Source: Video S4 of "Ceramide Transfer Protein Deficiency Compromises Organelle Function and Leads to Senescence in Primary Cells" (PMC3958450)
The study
Ceramide transfer protein (CERT) carries the lipid ceramide from the endoplasmic reticulum to the Golgi complex. The authors culture primary mouse embryonic fibroblasts from embryos lacking CERT (Cert gt/gt) and from wild-type siblings, and compare their lipids, organelles and growth.

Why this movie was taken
It is the Cert gt/gt half of a pair; the wild-type control is a separate movie. Live cells were stained with MitoTracker Red CMX, a mitochondrion-selective dye, and imaged by confocal microscopy (63x oil objective, 561 nm excitation). The methods state z-stacks of 4-6 sections 1 µm apart, a time step of 109 s and at least 8 intervals (16 min or more). The file has 12 frames; whether each is one time step is not stated. It is a single panel without a printed clock or scale bar. Red, grey and some green or yellow signal is visible; the paper does not explain these display colours, so which of them shows the dye is unsure.

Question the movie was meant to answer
What do the mitochondria of these cells look like, and how, if at all, do they change in shape and position over the recording?

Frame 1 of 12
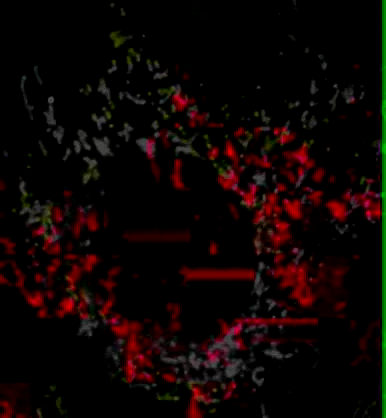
This fibroblast lacks CERT, so ceramide made in the endoplasmic reticulum loses its main protein-mediated route to the Golgi, where it is normally converted to sphingomyelin. Mitochondria touch the ER closely, and in other cells excess ceramide disturbs their membranes, lowers respiration and favours Drp1-driven fission. Normal fibroblast mitochondria form threads and branches that fuse, divide and travel along microtubules, so the recording asks whether this network keeps its shape and motion without CERT. MitoTracker Red CMX enters mitochondria according to their membrane potential, so labelled organelles were probably polarised when stained.

At the start, the mitochondria surround a large, mostly unlabelled region, probably the nucleus, and are crowded beside it and sparser toward the cell periphery. Most appear as separate dots, short rods and clumps; only a few thin threads remain in the outer cytoplasm, and one organelle is curled into a C. This looks more fragmented than a connected network, though the optical sections and blocky image could break up continuous tubules. The straight horizontal bars are image faults, and since it is unsure which signal carries the dye, I read only the shared distribution. One frame cannot show motion, or that CERT loss caused this shape.

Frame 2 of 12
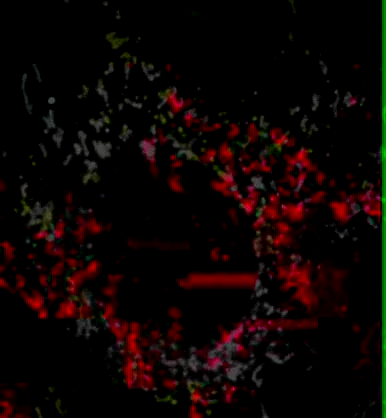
The mitochondria mostly keep their places while individual organelles bend. The two thin peripheral threads, the clumps beside the probable nucleus and the sparse outer cytoplasm are all recognisable from the previous frame, with only small shifts. In other fibroblasts, motor-driven mitochondria can cover several micrometres in a minute or two. If this interval is one 109 s step, most here are probably tethered or making short back-and-forth movements, though a quick out-and-back trip would be missed.

Shape is less fixed. The C-shaped mitochondrion below the nucleus has opened into a longer, gently bent form, and a flatter neighbour now looks more bowed. Cytoskeletal pulling or membrane bending could do this, as could rotation through the optical section. In the outer cytoplasm, a round body that touched a short rod now sits apart from it, which fits either fission or two touching organelles separating. The fragmented look therefore persists without clear further breakup, and CERT's role remains untested here.

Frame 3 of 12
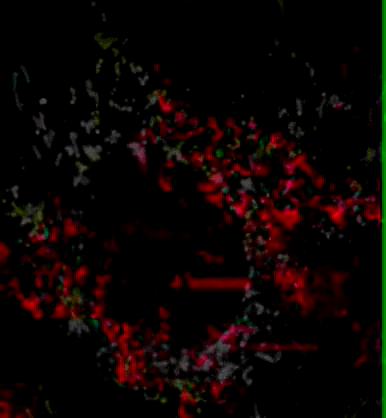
The mitochondria keep their arrangement while the whole population moves together. The peripheral threads, the juxtanuclear clumps and organelles on the opposite flank all shift the same way by a broadly similar amount, so this is probably stage drift or displacement of the whole cell. Motor transport along differently oriented microtubules would be expected to scatter them instead. The far opposite flank does travel somewhat farther, toward the nucleus, the first slight sign that the spacing across the cell is not fixed.

Relative to their neighbours, individual organelles still flex. The mitochondrion below the nucleus that had opened stays an open hook rather than curling back into a C; it looks slightly shorter, and its lower end is gathering into a compact knob. Its bowed neighbour is flatter. Lasting uncurling, from a change in membrane tension or cytoskeletal pull, therefore fits the first organelle better than a quick elastic rebound, although rocking through the optical section remains possible. The round peripheral body stays apart from its rod, which makes a brief tilt less likely but still cannot distinguish fission from simple separation.

Finer rearrangements in the crowded region beside the nucleus cannot be tracked through the blocky signal. The mostly short, separate forms persist without further clear breakup.

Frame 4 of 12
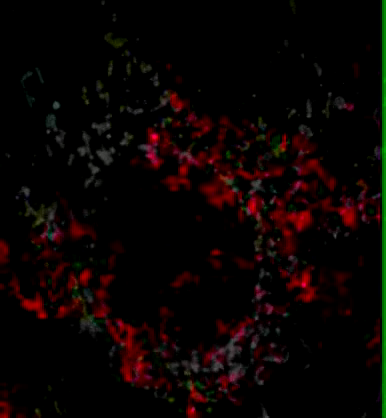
The mitochondria swing back the way they came, almost exactly undoing the last shared shift. A quick reversal of the whole field fits stage or registration jitter better than a migrating cell. The movement is not rigid, though: organelles on the thread-bearing flank travel nearly twice as far as those on the far opposite flank, so the two sides end slightly closer together, as they did in the previous interval. Slow shortening of the cytoplasm is probably beginning beneath the jitter.

The clearest change of shape is in the rod that parted from the round body. Its pronged outline fills into a paler, plump oval while the round body beside it stays small and bright. Swelling, retraction of its arms or a turn in the optical section could each do this; the two neighbours now clearly differ in form and staining.

One of the paired peripheral threads changes from almost straight to hooked at its outer end, as bending under microtubule or motor forces would produce, though tilt could contribute. Below the nucleus the uncurled mitochondrion remains an open hook with a compact lower end. On the opposite flank a peripheral organelle looks rounder, from contraction, coiling or an end-on view. No clear new fission or fusion is visible.

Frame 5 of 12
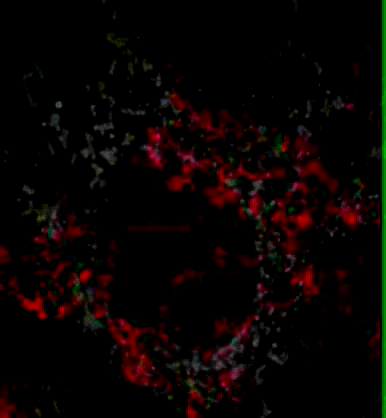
The two flanks draw slightly toward each other while the nucleus barely moves. Organelles on the flank with the thin threads edge inward, and the farthest ones on the opposite flank also move inward, whereas those along the nuclear margin and below it scarcely shift. With so little shared drift this time, the pattern continues the shortening begun in the earlier frames. Slight contraction of the cytoplasm, perhaps from actomyosin tension, could carry the mitochondria passively, although each step is small.

One organelle clearly moves on its own. The small bright body at the foot of the plump rod leaves it and travels outward by about one width of the round body, against the inward drift of its surroundings. Motor transport along a microtubule is the likeliest explanation, or release of a tether. On the opposite flank, a bead at the tip of a thin tubule now has a visible gap beneath it; this is a fission candidate, but fading of a thin neck would look the same.

The organelle that looked rounded on the opposite flank is irregular again, favouring coiling or a changing view over lasting swelling. The paired threads persist but are fainter, probably from focus or bleaching; potential loss cannot be read from this. The round body stays apart from the plump rod and keeps its brightness.

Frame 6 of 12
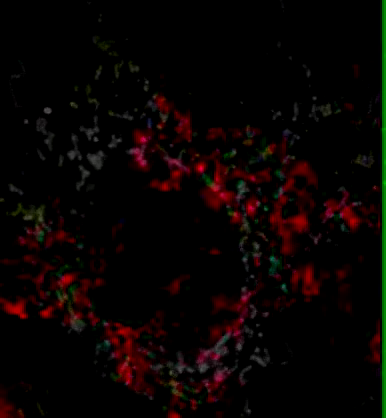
The mitochondrial field makes a large common sideways shift, opposite in direction to the one two frames ago, so stage jitter probably carries most of it. A smaller turn is superimposed: fine organelles below the nucleus go somewhat farther, while those beyond the upper margin also edge toward it. That combination fits slight rotation of the cell with a little shortening across it.

The small bright body keeps moving outward, again by more than one width of the round body and in the same direction as before. Two successive steps away from the plump rod favour directed transport over tethered jitter. On the opposite flank, the thin tubule and the clump beside it, separate until now, become linked by a bridge of signal. Contact or fusion are both possible, since nothing here reports mixing of their contents.

In the crowded zone beside the nucleus, a mitochondrion's thin diverging arms become longer and clearer. A branched tubule coming into focus is likelier than new fusion, though overlap is possible; it hints that sectioning hides some connections, so my fragmented reading may be overstated. The hooked mitochondrion below the nucleus keeps its open form. The paired threads fade further without breaking into visible fragments, so focus or bleaching remains the simplest explanation.

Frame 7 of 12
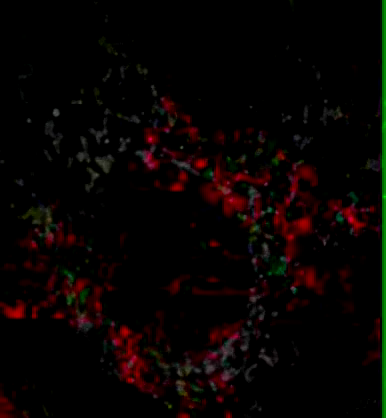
The mitochondrial field is carried sideways again, but it also converges on the nucleus. Organelles beyond the upper nuclear margin shift sideways and inward, while the hooked mitochondrion and its neighbours below shift sideways and slightly the opposite way, also inward. Rigid stage drift cannot bring opposite sides together, so the contraction suspected earlier gains support; actomyosin tension shortening the cell along one axis is a plausible guess. Slight rotation continues, and image distortion remains possible.

Beside the nucleus, the apparently branched mitochondrion is now mainly a slender rod, without its clear upright arm. That weakens my branched-tubule reading: a crossing organelle or one leaving the section explains it as well as fission. On the thread-bearing flank, the small body moves farther from the round body for a third interval. It has now gone about three widths of the round body from where it left the plump rod, always outward, which makes it the clearest case of independent, probably motor-driven movement so far. The round body stays apart from its rod, and on the opposite flank the tubule and clump remain bridged. The hooked mitochondrion keeps its shallow curve, without progressive breakup.

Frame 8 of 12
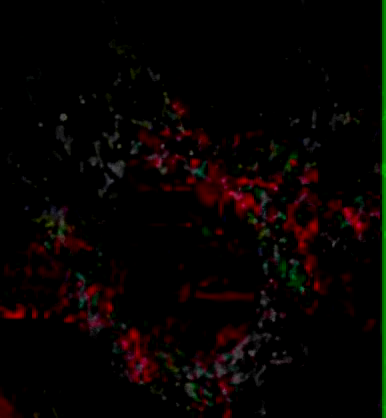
The mitochondrial field moves sideways together again, while the cytoplasm keeps shortening, now mainly from flank to flank. Organelles on the thread-bearing flank travel about half again as far as those on the far opposite flank, and those beside the nucleus move by an intermediate amount, so the flanks close on each other. Organelles above the nucleus and the hooked one below shift in much the same direction, so the convergence between those two sides is weaker than in the last interval. Contraction therefore continues beneath the shared drift rather than stopping.

Individual mitochondria keep changing shape. The hooked organelle straightens along its upper arm, while its bowed neighbour lies out as a nearly straight rod, so cytoskeletal flexing or rocking through the section still explains both. Beside the nucleus, the slender rod looks shorter and again carries an upright arm. That return weakens fission as the reason the arm vanished and favours changing focus or a crossing organelle.

On the thread-bearing flank, the small body's outward run ends and it regains a little ground on the round body. A run followed by a pause and slight return fits bidirectional motor transport. Short, separate forms still predominate, without progressive breakup.

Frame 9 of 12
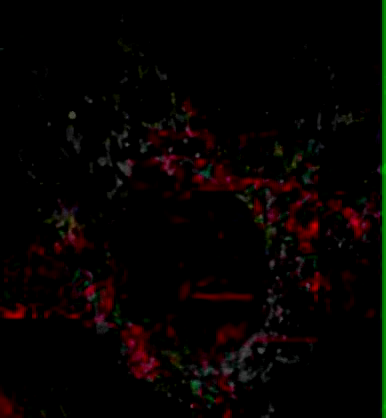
The mitochondrial field is being carried sideways and shortened along its direction of travel. Organelles on the thread-bearing flank move at least twice as far as those on the far opposite flank, while those beside and below the nucleus move by an intermediate amount. Rigid stage drift cannot produce that gradient. Measured against the nucleus, both flanks are moving inward, so the shortening seen over the last frames is growing stronger and is two-sided rather than a trailing edge catching up. Actomyosin tension in the cytoplasm is a plausible cause; no cell edge is visible to test it, and image distortion remains possible.

The round body, its plump rod and the small body travel almost as a unit, which favours passive carriage with shared cytoplasm now that the small body's run has ended. Below the nucleus, the hook persists while its straight neighbour turns up at one end again, another reversible bend. Fine forms newly visible along the nuclear margin were probably uncovered as coarse signal cleared, so I do not read them as arrivals or fission. Short, separate forms persist, and the round body keeps its brightness while most neighbours fade.

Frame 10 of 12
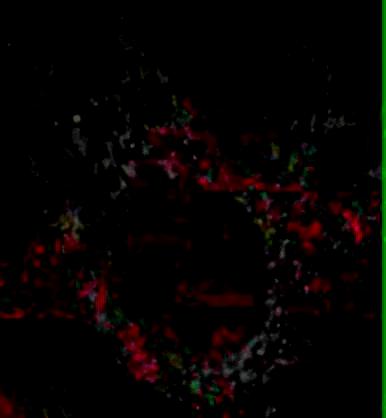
The cytoplasm is now drawing in from both sides toward a nucleus that stays almost still, carrying its mitochondria with it. With little shared drift this time, the convergence is plain: organelles on each flank move inward, most at the periphery, less midway and almost none along the nuclear margin. Neither stage drift nor directional migration alone gives this pattern. Actomyosin contraction or loosening adhesions, perhaps from imaging stress, are plausible causes. Synchronous dynein transport could look similar, and no cell edge is visible to confirm retraction. It continues the two-sided shortening of the last intervals at a somewhat higher rate.

The small body also closes on the round one, so local motion is superimposed. Along the nuclear margin, an upright mitochondrion now touches the dot above it to form one bent rod; contact, fusion or a shared focal plane would look alike. Most other beads there keep their spacing. Below the nucleus, the hook's lower end is a compact bulb and its neck has thinned almost to nothing, from constriction, bending or partly leaving the section. CERT's contribution cannot be judged from this cell alone.

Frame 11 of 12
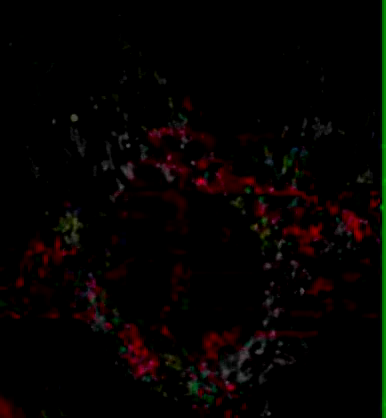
The cytoplasm keeps drawing toward the nucleus, but this interval's convergence is lopsided. The whole field, nucleus included, drifts slightly one way. Against that drift the round body's flank is nearly stationary, while mitochondria on the far opposite flank move in, by roughly twice as much as the beads along the adjacent nuclear margin. The distance between the flanks therefore still falls. Uneven actomyosin tension or adhesion could make one side yield more than the other; no cell edge is visible to test this.

The round and small bodies keep their spacing, so their earlier approach did not become a lasting encounter. Along the nuclear margin, the bent rod that formed when an upright mitochondrion met the dot above it now divides lower down, into a forked upper piece and a separate bead. This is the best fission candidate so far, and with the joining it could be a brief exchange between two organelles, but a thinning neck or tilt out of the section would look the same. Below the nucleus, the thinned neck between the bulb and its arm is visible again, showing how easily a connection can seem lost. Most neighbouring beads keep their order, without general breakup.

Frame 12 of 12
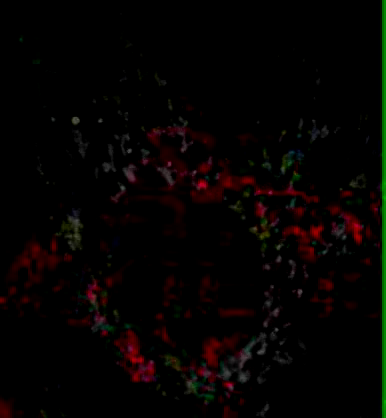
The cytoplasm is still drawing in, now from both flanks, carrying its mitochondria toward a nearly stationary nucleus. The round body's flank moves inward, and the far mitochondria opposite move inward more than the beads at the nuclear margin. Continuing or fluctuating actomyosin tension is a plausible cause, though no cell edge is visible to confirm it.

Along the nuclear margin, the gap between the forked piece and the bead below it widens into clear separation. That strengthens the fission candidate, although tilt is not excluded. On the opposite flank, the bridge between the thin tubule and its clump has gone, so their earlier link was more likely a contact than a lasting fusion. The round and small bodies drift slightly apart, more like local jitter than transport, while a second small dot now lies close on the round body's other side, probably one that moved in from nearby. The repeated coarse patches inside the nucleus are image copies, not arriving mitochondria.

The round body has stayed bright and compact, if anything a little larger, while the peripheral threads have almost vanished and the plump rod has paled. By the end, these CERT-deficient mitochondria remain mostly short and separate, flexing and being carried with the cytoplasm without progressive breakup. Only comparison with the control could link that to CERT.

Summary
Without CERT, ceramide loses its main protein route from ER to Golgi. The mitochondria touching that ER have their shape set by fission, fusion, tethering and the cytoskeleton. If each frame is one 109 s step, the movie lasts about 20 min. At the start, mostly short, separate mitochondria surround the probable nucleus, with a few peripheral threads. By about 2 min (frame 2) a C-shaped mitochondrion opens into a hook, which it remains, and a round body has parted from its rod; by frame 4 the rod has become a plump, pale oval. Large back-and-forth shifts of the whole field (frames 3-9) are probably stage jitter. Beneath them the flanks close steadily, faintly from frame 3 and fastest in frames 9-12: the mitochondrial field shortens by about a tenth overall, and the round body's distance to the opposite flank falls by roughly a sixth. The ring of mitochondria around the nucleus also tightens by about a tenth, so contracting or rounding cytoplasm probably carries them, though a focus change could contribute. One small body travels independently, outward in frames 5-7.

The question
These mitochondria appear mostly as dots, short rods and curled forms around the nucleus, with few threads. They flex and are carried collectively, while neighbours largely keep their places. Few events qualify as fission or fusion: the round body's separation (frame 2), a bead at a tubule tip (frame 5), a bridge that forms and is lost (frames 6-12), and a rod that joins a dot and then divides lower down (frames 10-12). None is certain. The wild-type movie, also one cell, looks different: long, dense, interconnected threads whose arrangement changes visibly between frames. The authors' caption to it reports decreased fission and fusion in the mutant, which fits this contrast. Fragmented form with few events suggests slowed remodelling rather than ongoing breakup. But the mutant file is more degraded and fades far more, which exaggerates fragments; one cell each cannot establish the effect of CERT loss.

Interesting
1. Peripheral mitochondria converge on the nucleus while their signal fades: average signal falls by roughly 60%, most at the thin periphery, against under a tenth in the control. Weak signal lost in the degraded file inflates the fall, but bleaching, loss of focus as the cell rounds, or light damage could underlie it. In other fibroblasts, laser excitation of red mitochondrial dyes alters mitochondrial shape, notably when fission is restricted (PMC11853634). I am fairly sure of the convergence, unsure of its cause. Test with membrane and nuclear labels, lower light, and blebbistatin or dynein inhibition in both genotypes.

2. A round body stays bright and compact, perhaps enlarging slightly, while the rod it left swells or rounds and pales. This could be fission yielding unequal daughters, as in quality control, or a non-mitochondrial compartment holding dye. I am fairly sure of the separation and the different fates, unsure of identity. Test with a matrix fluorescent protein plus LAMP1, lipid-droplet markers and Parkin, and TMRM for potential.

3. One small body leaves the rod's foot and runs outward for three intervals, about three widths of the round body, before pausing. Motors therefore probably still work in at least one place, and most other mitochondria may be tethered. My confidence in the movement is fairly high, in its mechanism moderate. Test with faster full-depth stacks, microtubule and ER labels, nocodazole, photoactivatable matrix protein to score fusion, and CERT re-expression.

